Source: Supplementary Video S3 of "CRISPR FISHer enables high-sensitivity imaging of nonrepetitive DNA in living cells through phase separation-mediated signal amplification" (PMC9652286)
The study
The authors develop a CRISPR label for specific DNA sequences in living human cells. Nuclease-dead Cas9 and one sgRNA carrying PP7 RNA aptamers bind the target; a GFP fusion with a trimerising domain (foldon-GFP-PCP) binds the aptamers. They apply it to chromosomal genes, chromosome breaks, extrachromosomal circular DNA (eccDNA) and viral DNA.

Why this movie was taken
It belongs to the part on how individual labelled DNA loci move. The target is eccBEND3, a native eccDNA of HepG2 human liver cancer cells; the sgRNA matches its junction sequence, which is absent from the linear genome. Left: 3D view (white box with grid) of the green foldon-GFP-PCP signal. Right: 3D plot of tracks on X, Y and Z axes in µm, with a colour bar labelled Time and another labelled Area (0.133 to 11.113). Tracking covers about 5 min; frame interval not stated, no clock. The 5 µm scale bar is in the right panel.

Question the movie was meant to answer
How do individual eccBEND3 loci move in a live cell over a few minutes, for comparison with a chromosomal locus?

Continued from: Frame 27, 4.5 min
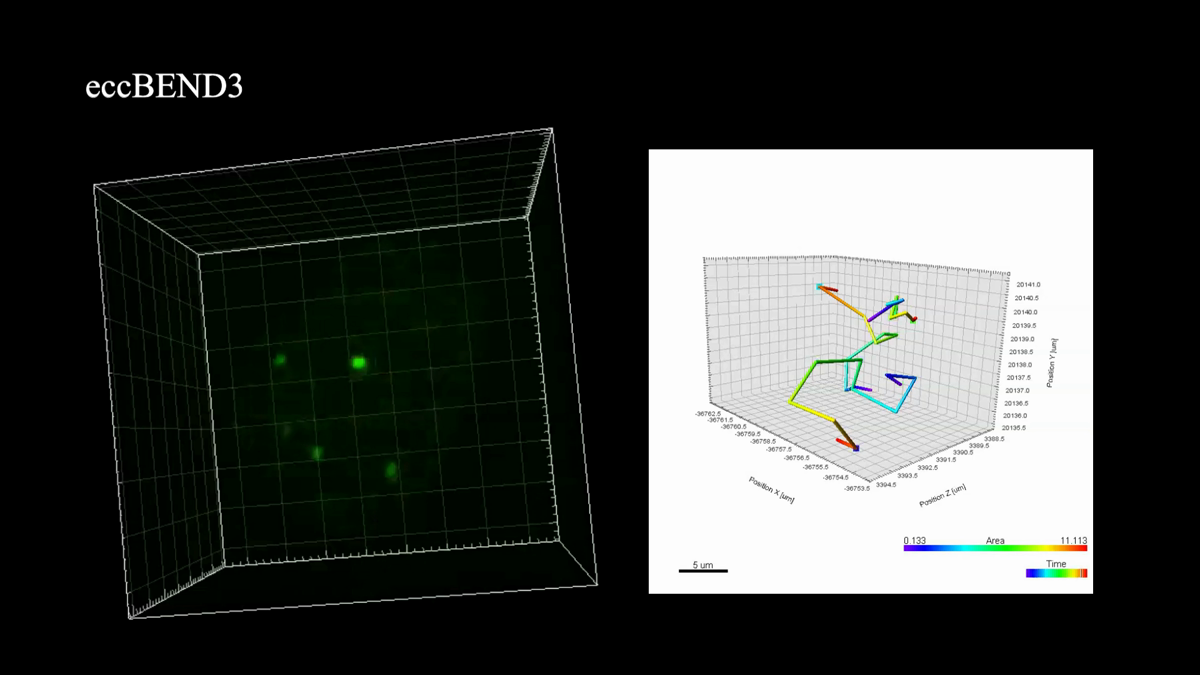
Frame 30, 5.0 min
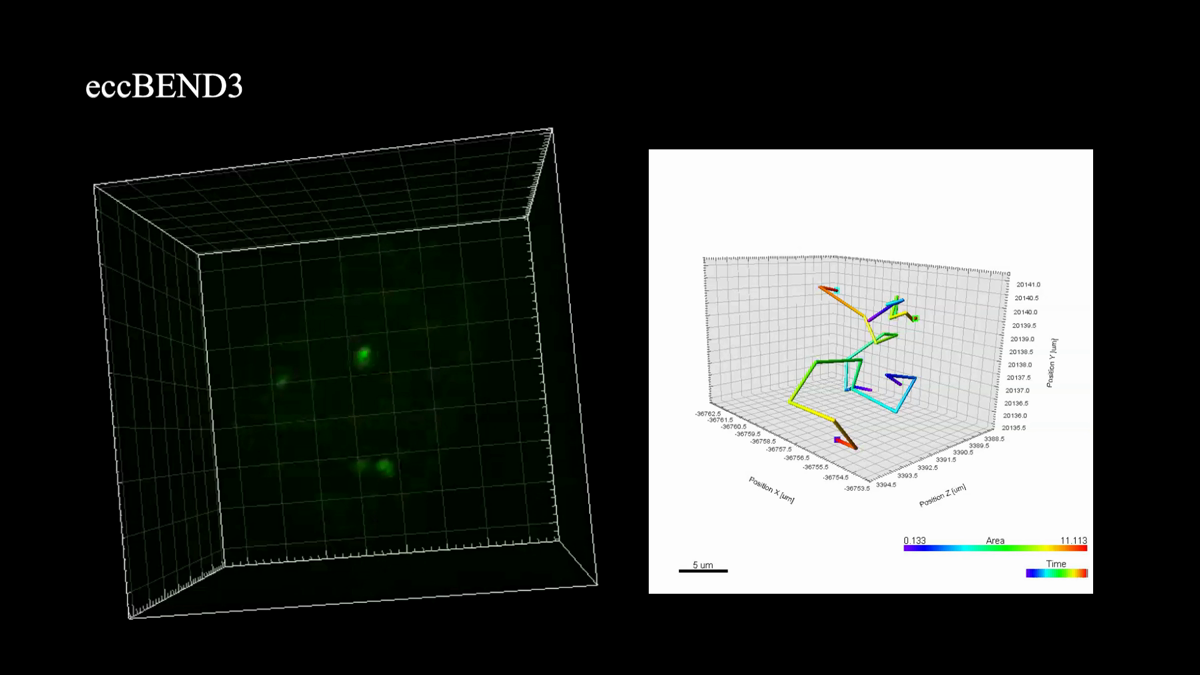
The eccBEND3 circles end the recording still moving independently. The long-dominant focus shifts by only about half its earlier width, toward the upper right, while the upper-left focus moves downward by more than its own width and dims. These opposite movements exclude simple in-plane drift. The dominant focus is now clearly weaker, with about half of its starting signal. The nuclear haze has fallen by a similar share since the start, so cumulative bleaching probably accounts for part of this, but the haze hardly changes in this last interval, leaving room for motion, depth change or label loss.

The lower-right focus backs up slightly and becomes lobed, suggesting two unresolved circles, motion during acquisition or an uneven label assembly. A dim neighbour appears beside it as the lower-left focus vanishes; this may be one circle after a long inward step, or another entering view. Their proximity does not show a physical link.

In the plot, two wandering tracks finish by doubling back, and the lower one probably follows the lower-right focus at the end. Linking that track back to the former central focus is less secure, because it makes long steps between 2.4 and 3.4 min, when the central focus scarcely moved sideways. Reversals after long steps suit diffusion with intermittent trapping better than sustained transport, without proving it. The compact third track is probably the dominant, slowed focus. Whether eccBEND3 outpaces a chromosomal locus needs the companion recording.

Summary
In this HepG2 nucleus, dCas9 and an sgRNA mark the eccBEND3 junction, and trimerising foldon-GFP-PCP builds a bright assembly there. Because the circles are not part of a chromosome fibre, local chromatin and transient contacts probably set their mobility. About eight foci are visible at 0.0 min; another label found 2 to 16 eccBEND3 copies per HepG2 cell (PMC12786294). From 0.3 min they move independently. At 0.9 and 4.5 min several shift the same way, but the nuclear outline barely moves, so nuclear drift is minor. Between 1.4 and 2.4 min the left-hand and lower foci rearrange strongly, while the brightest moves less. A central focus stays nearly still sideways from 2.9 to 3.4 min, then takes a long step at 4.0 and perhaps another at 4.5 min. Foci repeatedly dim and recover; in a rendered stack this could reflect leaving the sampled depth, motion during acquisition or label exchange. The nuclear haze fades by about 8% up to 1.9 min and by nearly half over the whole movie, and the dominant focus also ends at about half its signal. Bleaching therefore probably contributes, mainly after 2.4 min, and fewer visible foci does not mean lost DNA.

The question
Partly. Individual eccBEND3 loci move independently and unequally. The long-dominant focus mostly steps back and forth over about its own width, while others probably cross much of the nucleus. The changed spacing between 1.4 and 2.4 min, the separation at 4.0 min and the opposite movements by 5.0 min show this best. In the plot, one compact track and two wandering ones agree; by the axes the wandering tracks take steps well over 1 µm and span several micrometres, although the scale bar does not match the axes. Uneven steps and reversals fit diffusion with intermittent trapping, but sparse sampling and uncertain identities leave this unproven. No chromosomal locus appears here. In the paper's companion movies, the Chr3Rep and PPP1R2 loci keep their arrangement, and their longest plotted steps are 0.328 and 0.267 µm. The comparison therefore favours greater eccBEND3 mobility, with caveats: few cells, possibly different time intervals, and tracks here that could join different circles and so exaggerate steps.

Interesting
First, the focus that is brightest for most of the movie is also among the least mobile. It could be a cluster of circles, a heavier label assembly, or a circle in dense chromatin; it is also the easiest to follow, which biases the comparison. Confidence is moderate for the pattern and low for the cause. Compare brightness with diffusion across many cells, count copies by DNA FISH, and repeat with a non-trimerising label.

Second, the central focus switches from near sideways rest (2.9–3.4 min) to a long step (4.0 min). This could reflect capture and release by chromatin or transcription sites. Another label also found confined and intermittently hopping eccBEND3 signals in one cell, over 10 s (PMC12786294). However, a wandering track keeps making long steps during the apparent rest; if it follows this focus, the circle was moving in depth. Confidence is low. Faster volumetric tracking, simulated diffusion controls and transcription inhibition would help.

Third, foci approach, separate or look lobed (1.9, 2.4 and 5.0 min). Circles may associate transiently, foldon may bridge them, or they may merely overlap optically. In glioblastoma stem cells, other and oncogene-bearing circles showed no routine clustering (PMC9728993). Confidence is low. Super-resolution imaging, two-colour labelling of different circles and a monomeric label could distinguish these.

